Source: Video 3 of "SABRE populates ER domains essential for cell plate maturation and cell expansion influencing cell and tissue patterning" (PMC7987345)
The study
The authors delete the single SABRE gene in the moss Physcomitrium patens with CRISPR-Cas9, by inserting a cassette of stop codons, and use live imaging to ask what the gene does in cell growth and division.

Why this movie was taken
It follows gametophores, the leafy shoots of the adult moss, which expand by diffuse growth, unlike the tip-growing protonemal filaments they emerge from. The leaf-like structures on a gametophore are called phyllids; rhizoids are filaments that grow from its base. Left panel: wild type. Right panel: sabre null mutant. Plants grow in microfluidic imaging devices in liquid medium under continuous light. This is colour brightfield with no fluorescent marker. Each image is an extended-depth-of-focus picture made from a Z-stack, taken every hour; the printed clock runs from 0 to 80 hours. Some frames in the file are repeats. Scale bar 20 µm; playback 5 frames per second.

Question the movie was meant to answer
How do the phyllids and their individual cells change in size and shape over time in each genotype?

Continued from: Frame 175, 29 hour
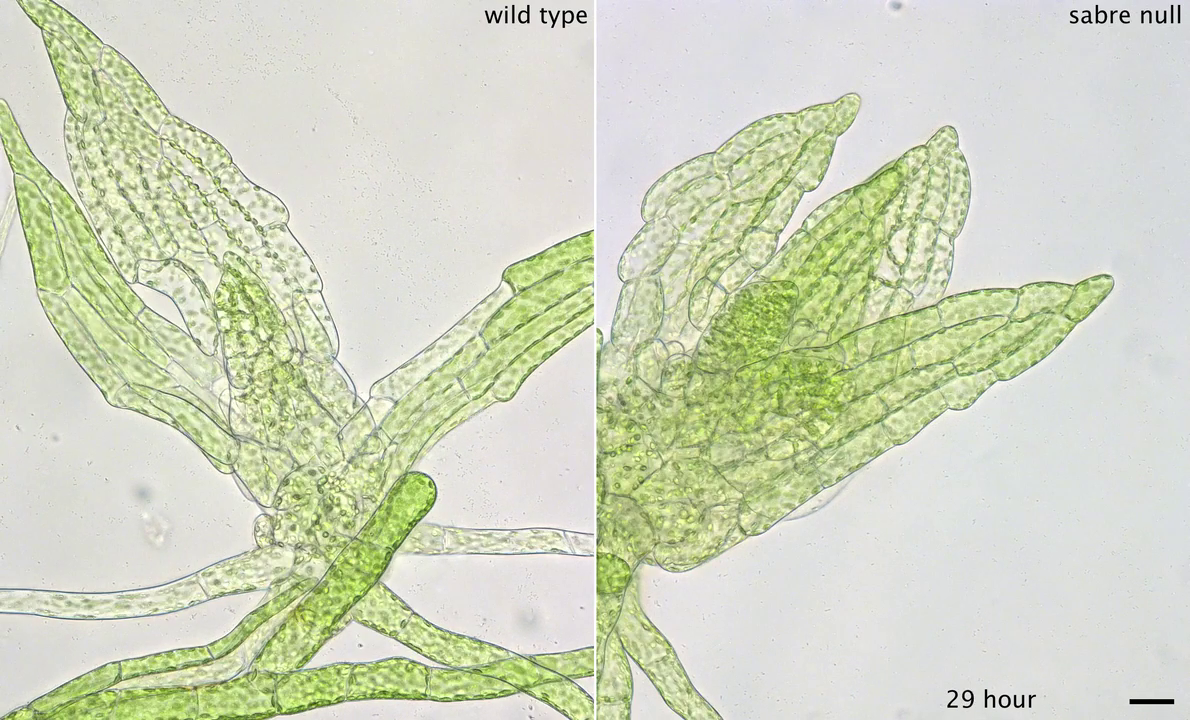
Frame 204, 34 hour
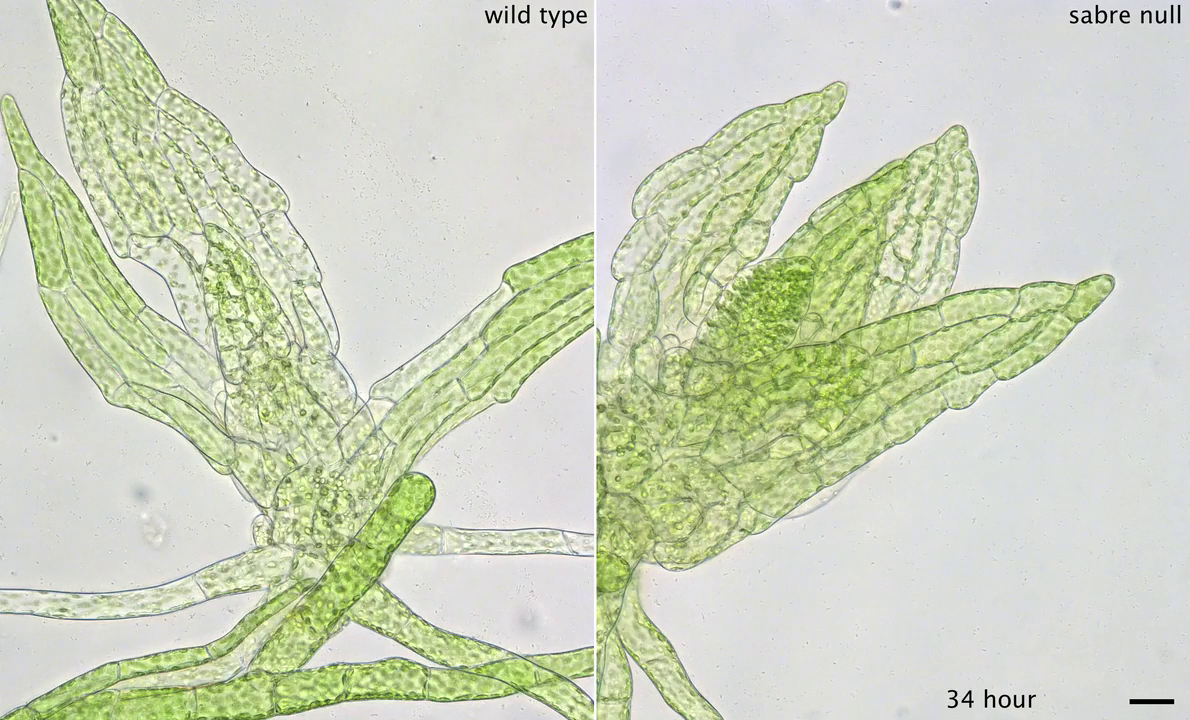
The next wild-type phyllid is moving into its expansion phase: its tip climbs about 15 µm in five hours, and chloroplasts that were tightly packed now spread around clearer cell interiors, probably because vacuoles are enlarging. The larger phyllid in front of it also still elongates. Its basal margin advances only a few micrometres, its middle shoulder about 5 µm and its upper margin about 12 µm.

In the mutant, the dense young phyllid near the apex extends by about 13 µm, close to the pace of the young wild-type blade, which supports my suggestion that early organ growth is largely spared. It stays blunt and packed with chloroplasts, so it is probably at an earlier stage and not a matched comparison.

The mutant's uppermost older phyllid swings outward by about 8 µm. Its margin cells shift with its tip and keep their proportions, so it is being tilted rather than growing, perhaps pushed by the young blade enlarging at its base. The lowest older phyllid stays still.

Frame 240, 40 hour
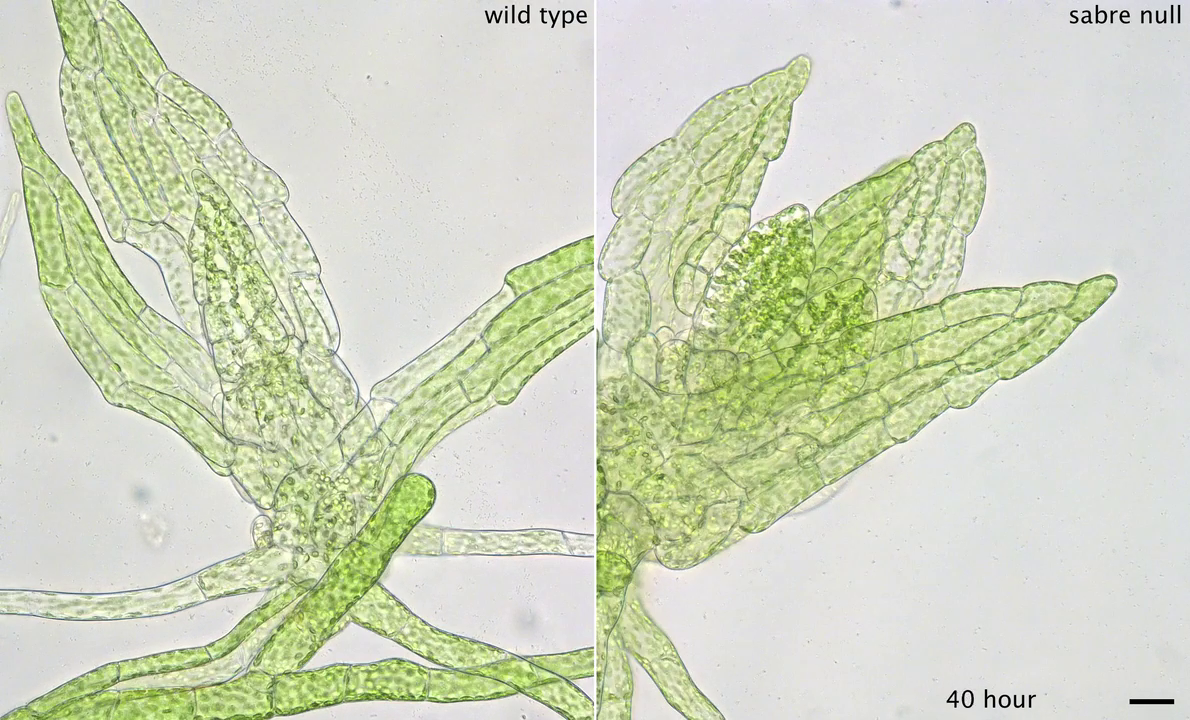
Young phyllids in both genotypes are now extending at similar rates. The wild-type blade in front of the larger phyllid advances its tip by about 25 µm in six hours, narrowing to a point as clear interiors show between its chloroplasts. The larger phyllid behind it is slowing, its margin teeth moving only about 5–10 µm.

In the mutant, the dense young phyllid advances by about 23 µm. Its cells along the exposed margin and tip develop clear outer zones, with chloroplasts clustered farther inside, probably as vacuoles enlarge and turgor-driven expansion begins. A second, rounded young phyllid also emerges beside it. This strengthens the view that early growth is largely spared without SABRE. The blade remains blunt and broad, but its earlier stage could explain that; the useful test is whether its newly vacuolating cells now lengthen.

The mutant's uppermost older phyllid swings out by nearly 20 µm, keeping its cell proportions, which again fits pushing by the growing young blade.

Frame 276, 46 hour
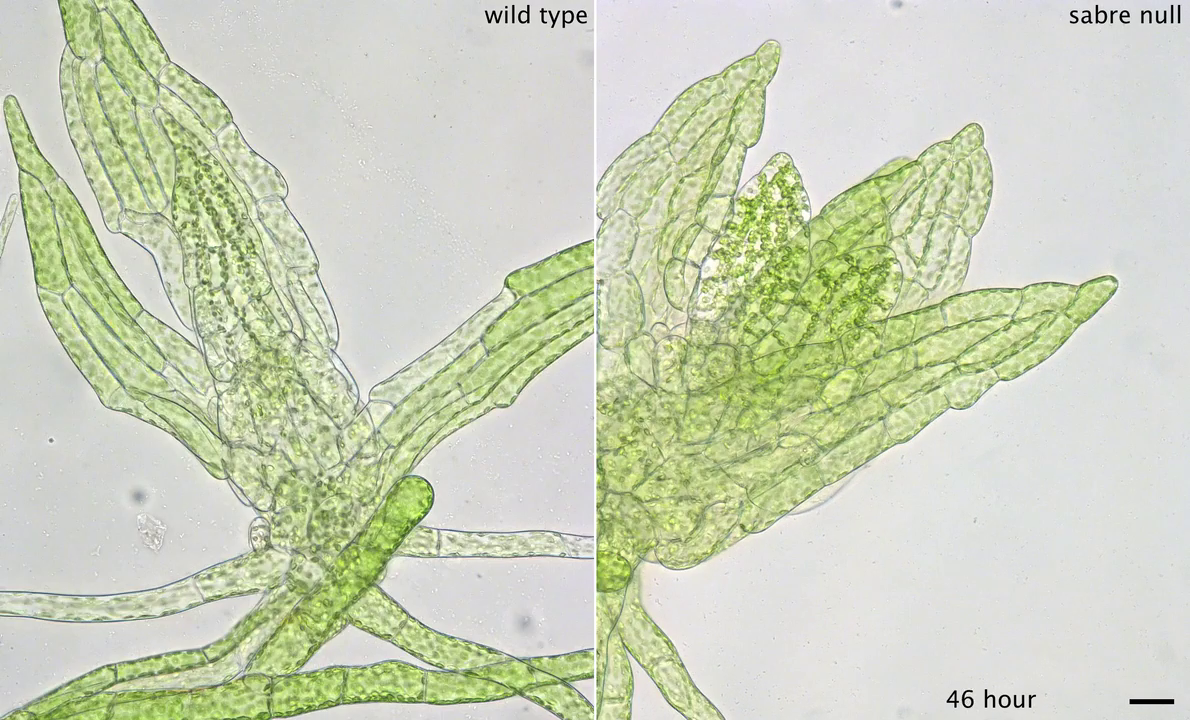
The mutant's dense young phyllid keeps elongating, and its blunt end is becoming a point. Its tip advances steadily by about 25 µm in six hours, roughly 4 µm per hour, while its exposed width changes little. Growth is therefore still channelled mainly into length, and the earlier bluntness was probably its young stage rather than lost directional control. Clear, chloroplast-poor spaces widen along its outer margin, especially lower on the blade, consistent with enlarging vacuoles. Individual walls are too obscured to show whether the cells themselves lengthen.

The neighbouring rounded mutant phyllid also grows, its outer margin and tip moving about 8–10 µm. The uppermost older phyllid swings outward about 15 µm, with little change in cell proportions.

The wild-type young blade advances by roughly 30 µm, about 5 µm per hour and a little faster than over the previous six hours. Its chloroplasts become more clearly aligned in lengthwise files, while the larger phyllid behind it barely extends. The mutant blade thus keeps its pace while the wild type begins to draw slightly ahead; early extension still looks largely spared without SABRE, and final size remains the decisive comparison.

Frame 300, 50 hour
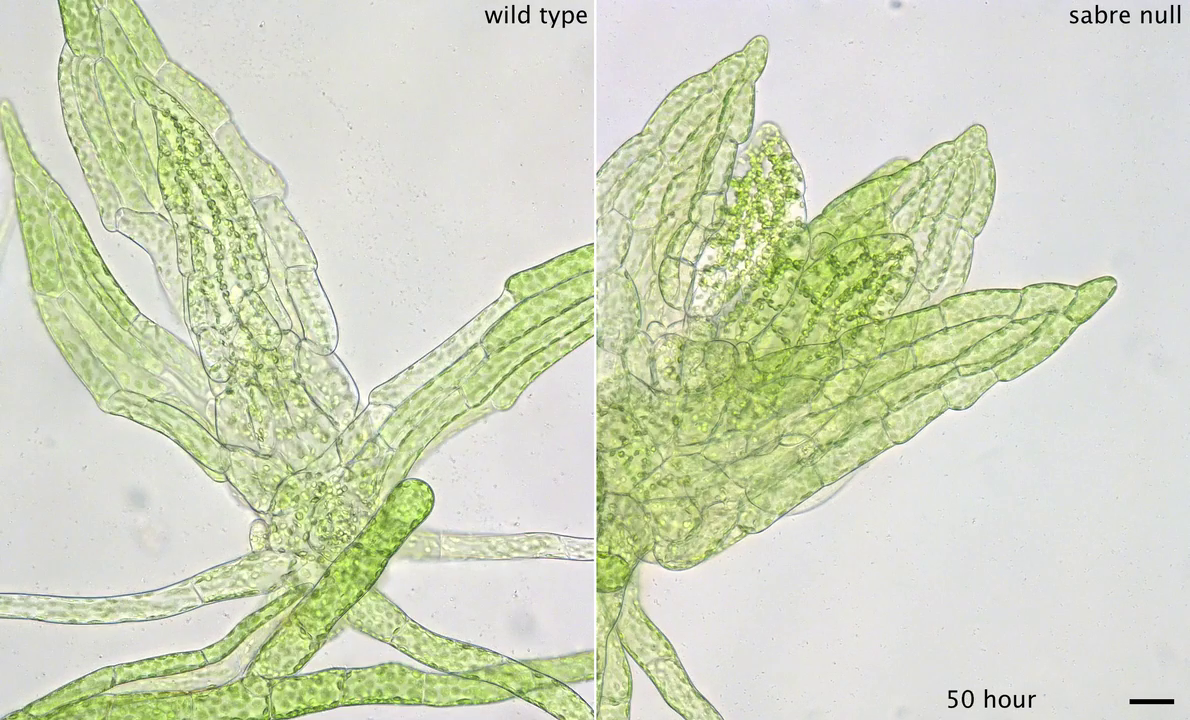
The young phyllids in both genotypes are still elongating, with the wild type keeping its slight lead. The wild-type blade's tip advances about 20 µm in four hours while its base stays nearly fixed, and its chloroplasts draw out into clearer lengthwise files, as expected if diffuse expansion is stretching cells along the blade. The larger phyllid behind it holds its margin teeth in place, so it has probably almost stopped expanding.

The mutant's young phyllid advances steadily by about 15 µm, keeping its earlier pace of nearly 4 µm per hour. Its packed chloroplasts loosen into strings around clear spaces, which fits continued vacuole enlargement and shows this blade has not yet slowed as the earlier mutant phyllid did. Chloroplast rearrangement alone could contribute, and cell lengths remain unreadable.

The rounded neighbour extends by roughly 8 µm, its chloroplasts also forming rows around clearer interiors. The uppermost older phyllid swings out only about 6 µm; the other older tips stay still.

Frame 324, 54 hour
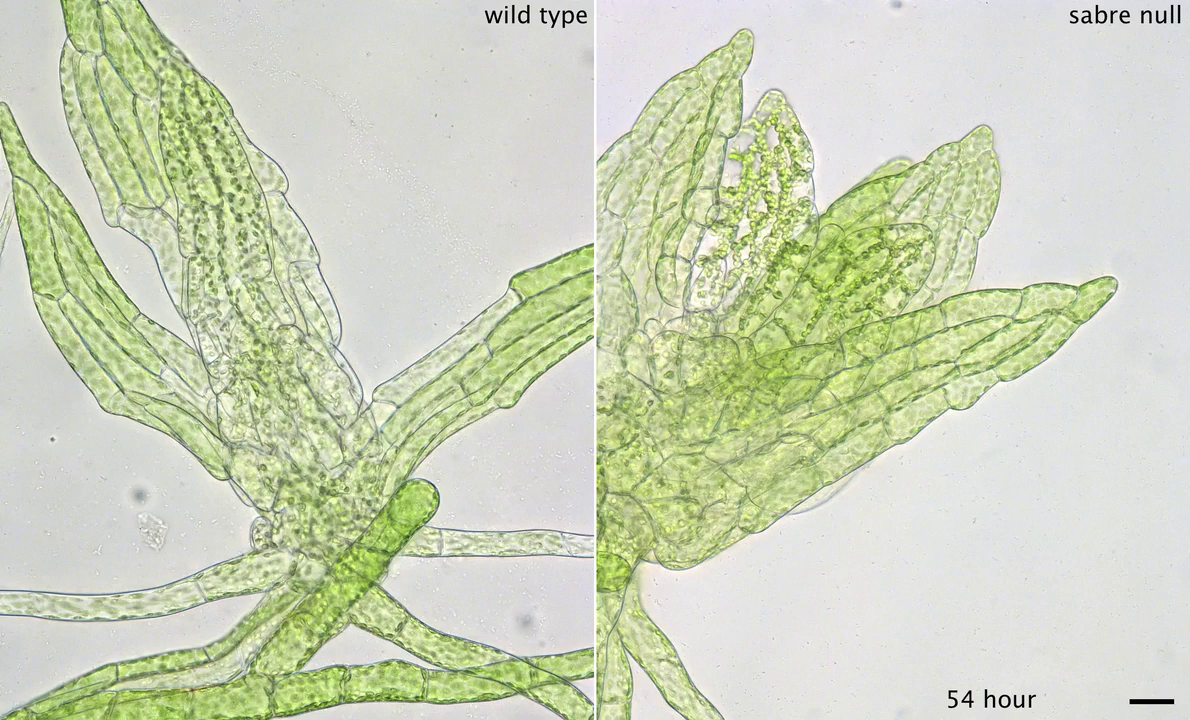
The wild-type young blade is in rapid elongation and pulling ahead of its mutant counterpart. Its tip climbs about 25 µm in four hours, roughly 6 µm per hour, while the larger phyllid's margin teeth behind it hardly move. By 54 hours its chloroplasts look less confined to rows and more scattered across the cells, as in the older blade while it expanded, though sharper focus contributes to this appearance.

The mutant's young phyllid holds its earlier pace, its tip advancing about 14 µm. Its chloroplasts now form strands around larger clear spaces through much of the blade, probably thin cytoplasm stretched around growing vacuoles. These cells therefore seem to be vacuolating without the organ speeding up as the wild-type blade has, which hints at a limit in wall expansion rather than in entering that phase; unmatched stages could also explain it.

The rounded mutant neighbour extends about 8 µm, and the uppermost older phyllid tilts outward by a similar distance.

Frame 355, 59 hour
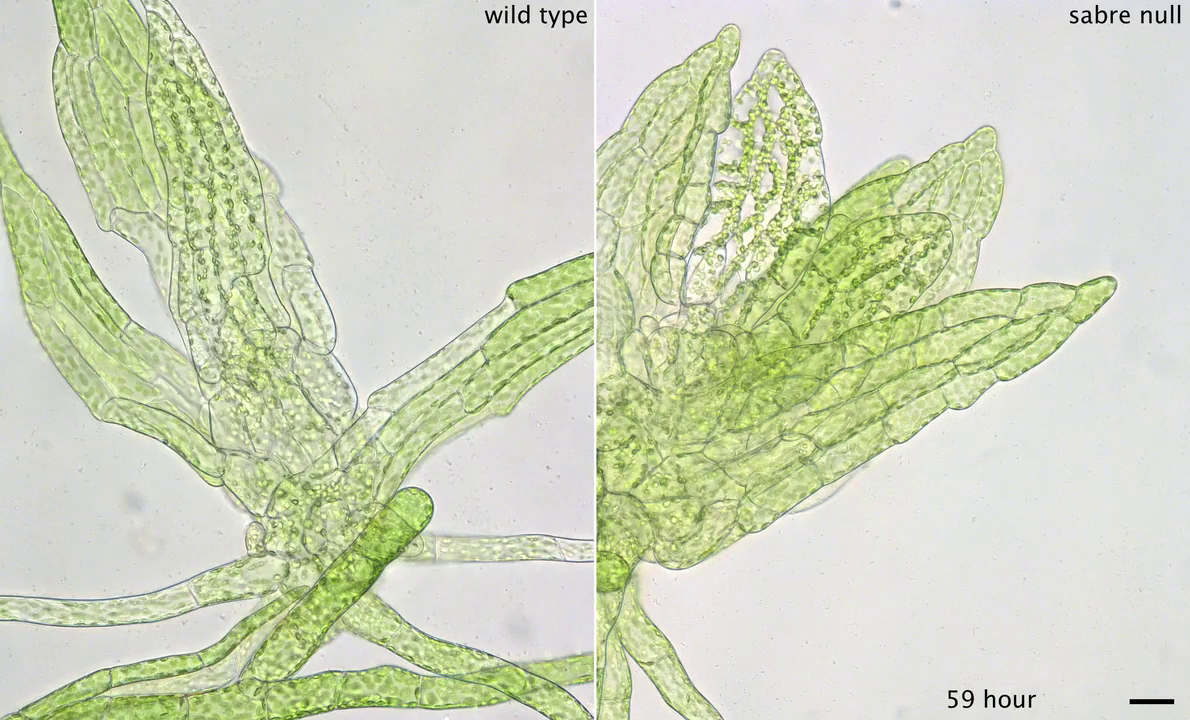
The wild-type young blade is still elongating rapidly, its tip climbing out of the field by about 57 hours. Its chloroplasts become more widely spaced, consistent with continued cell expansion. Between 55 and 56 hours the outer phyllid swings outward and goes out of focus, while the shoot base and nearby filament shift slightly. A change that sudden is probably the shoot tilting or settling, so some of the tip's advance is not growth. By 59 hours a pale, rounded filament tip emerges from behind the blunt filament at the base.

The mutant's young phyllid advances about 18 µm in five hours, keeping its pace near 3.7 µm per hour rather than accelerating. Chloroplasts now line the cross walls of some cells on its inner side, so one cell can be followed: it lengthens from about 16 to 20 µm. Cell elongation along the blade therefore does proceed without SABRE. Chloroplast strands separate around longer clear spaces, supporting continued vacuole enlargement. The outer margin moves out by roughly 5 µm, through modest widening or unfolding.

The rounded mutant neighbour extends about 9 µm and its chloroplast rows become clearer. The uppermost older phyllid tilts farther; the other older tips stay still.

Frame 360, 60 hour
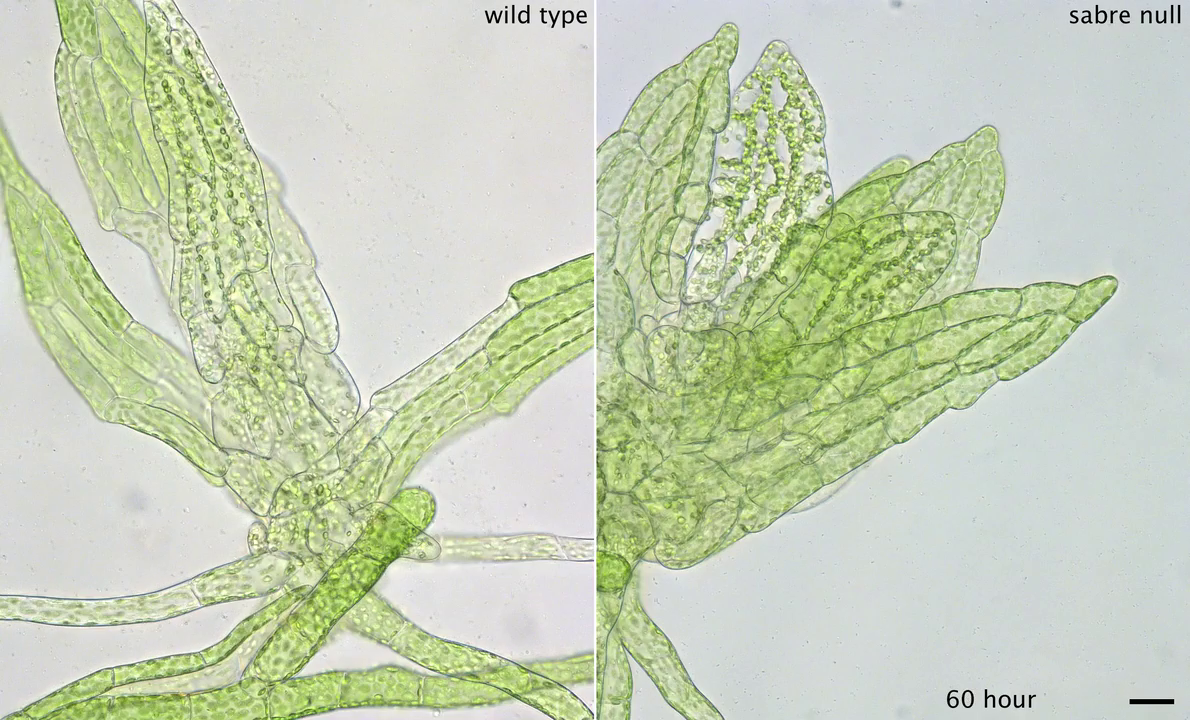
The mutant's young phyllid continues its steady elongation, with its tip advancing about 4 µm this hour. Its chloroplast strands still run around long clear spaces, so the cells probably remain highly vacuolate, but one hour shows no acceleration. The rounded neighbour gains roughly 2–3 µm, again in the direction of its tip.

The lowest older mutant phyllid makes a useful contrast because its cell walls are easy to trace. Its cross walls, margin notches and tip all hold their positions, so its cells are neither lengthening nor widening measurably. They contain many chloroplasts and look intact, which suggests they have matured and stopped expanding rather than collapsed. Many are only two to three times as long as wide, roughly 25–50 µm long, whereas many lengthwise cells of the older wild-type phyllids reach 50–75 µm at about 10 µm wide. That is what early arrest of elongation would leave, although this blade's growth was not recorded.

The wild-type young blade's tip is outside the field and the older phyllids change little. The pale filament at the base gains about 8 µm and clears the blunt filament in front of it, so tip growth continues there.

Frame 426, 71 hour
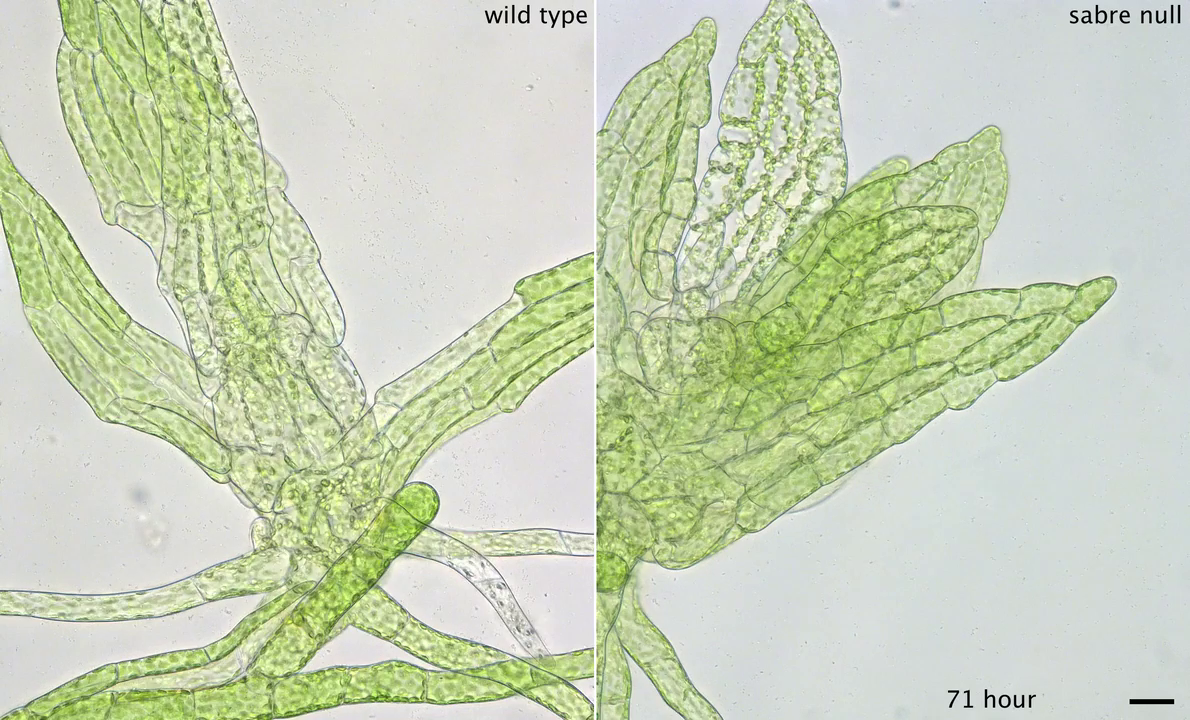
A second filament grows out from the wild-type base. It extends about 70 µm in 11 hours, slowing between 63 and 66 hours and then reaching about 10 µm per hour, while its width stays nearly constant. Its pale tip and sparse plastids suggest a rhizoid growing by wall delivery to the apex. By 71 hours an oblique cross wall divides it behind the tip, so its tip cell probably divided while extending, as in the first rhizoid.

In the mutant, the young phyllid keeps elongating but is slowing. Its tip advances nearly 3 µm per hour before leaving the field around 67 hours, down from 3.7. The cell I followed earlier lengthens from about 20 to 26 µm, while its width stays near 17 µm once its free edge is exposed, so growth is still lengthwise. The blade looks broader mainly because the older phyllid swings away and uncovers its inner margin; its full width then holds steady. Its margin cells bulge between their junctions. The rounded neighbour slows more clearly, gaining about 10 µm as its packed chloroplasts spread out.

The wild-type blade's tip is outside the field, but a cell near its base lengthens from about 36 to 41 µm, so cells of both genotypes are still elongating, from a longer start in the wild type.

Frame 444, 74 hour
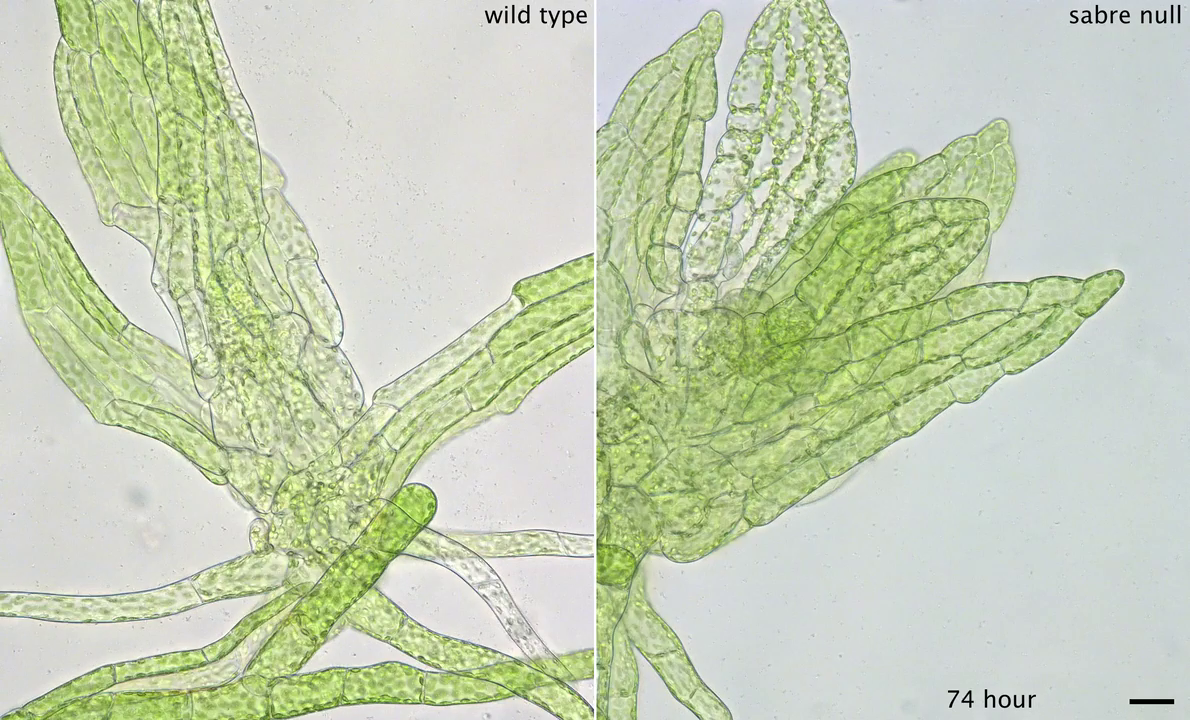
The mutant's growing phyllids have little measurable net expansion left in these three hours. The rounded young phyllid's tip moves about 5 µm, but the mature tips beside it, which have long been still, move as far in the same direction. Nearly all of that advance is therefore the whole shoot shifting or being carried, leaving perhaps 1–2 µm of true growth at most. The larger young blade's visible part keeps nearly the same width, and the cell I followed in it now holds at about 26–27 µm long, although its margin cells stay bulged. Its chloroplast strands rearrange around the clear interiors, showing live, highly vacuolate cells that still move their organelles without much enlargement.

A small, dense, rounded body persists near the mutant apex, probably a still younger phyllid, consistent with organ initiation outlasting expansion.

In the wild type, the outer phyllids hold their shape, while the central blade still extends slowly: a cell near its base reaches about 45 µm. Chloroplast-rich young tissue stands out more clearly within the blade's base, though focus may contribute. The blade's tip remains outside the field.

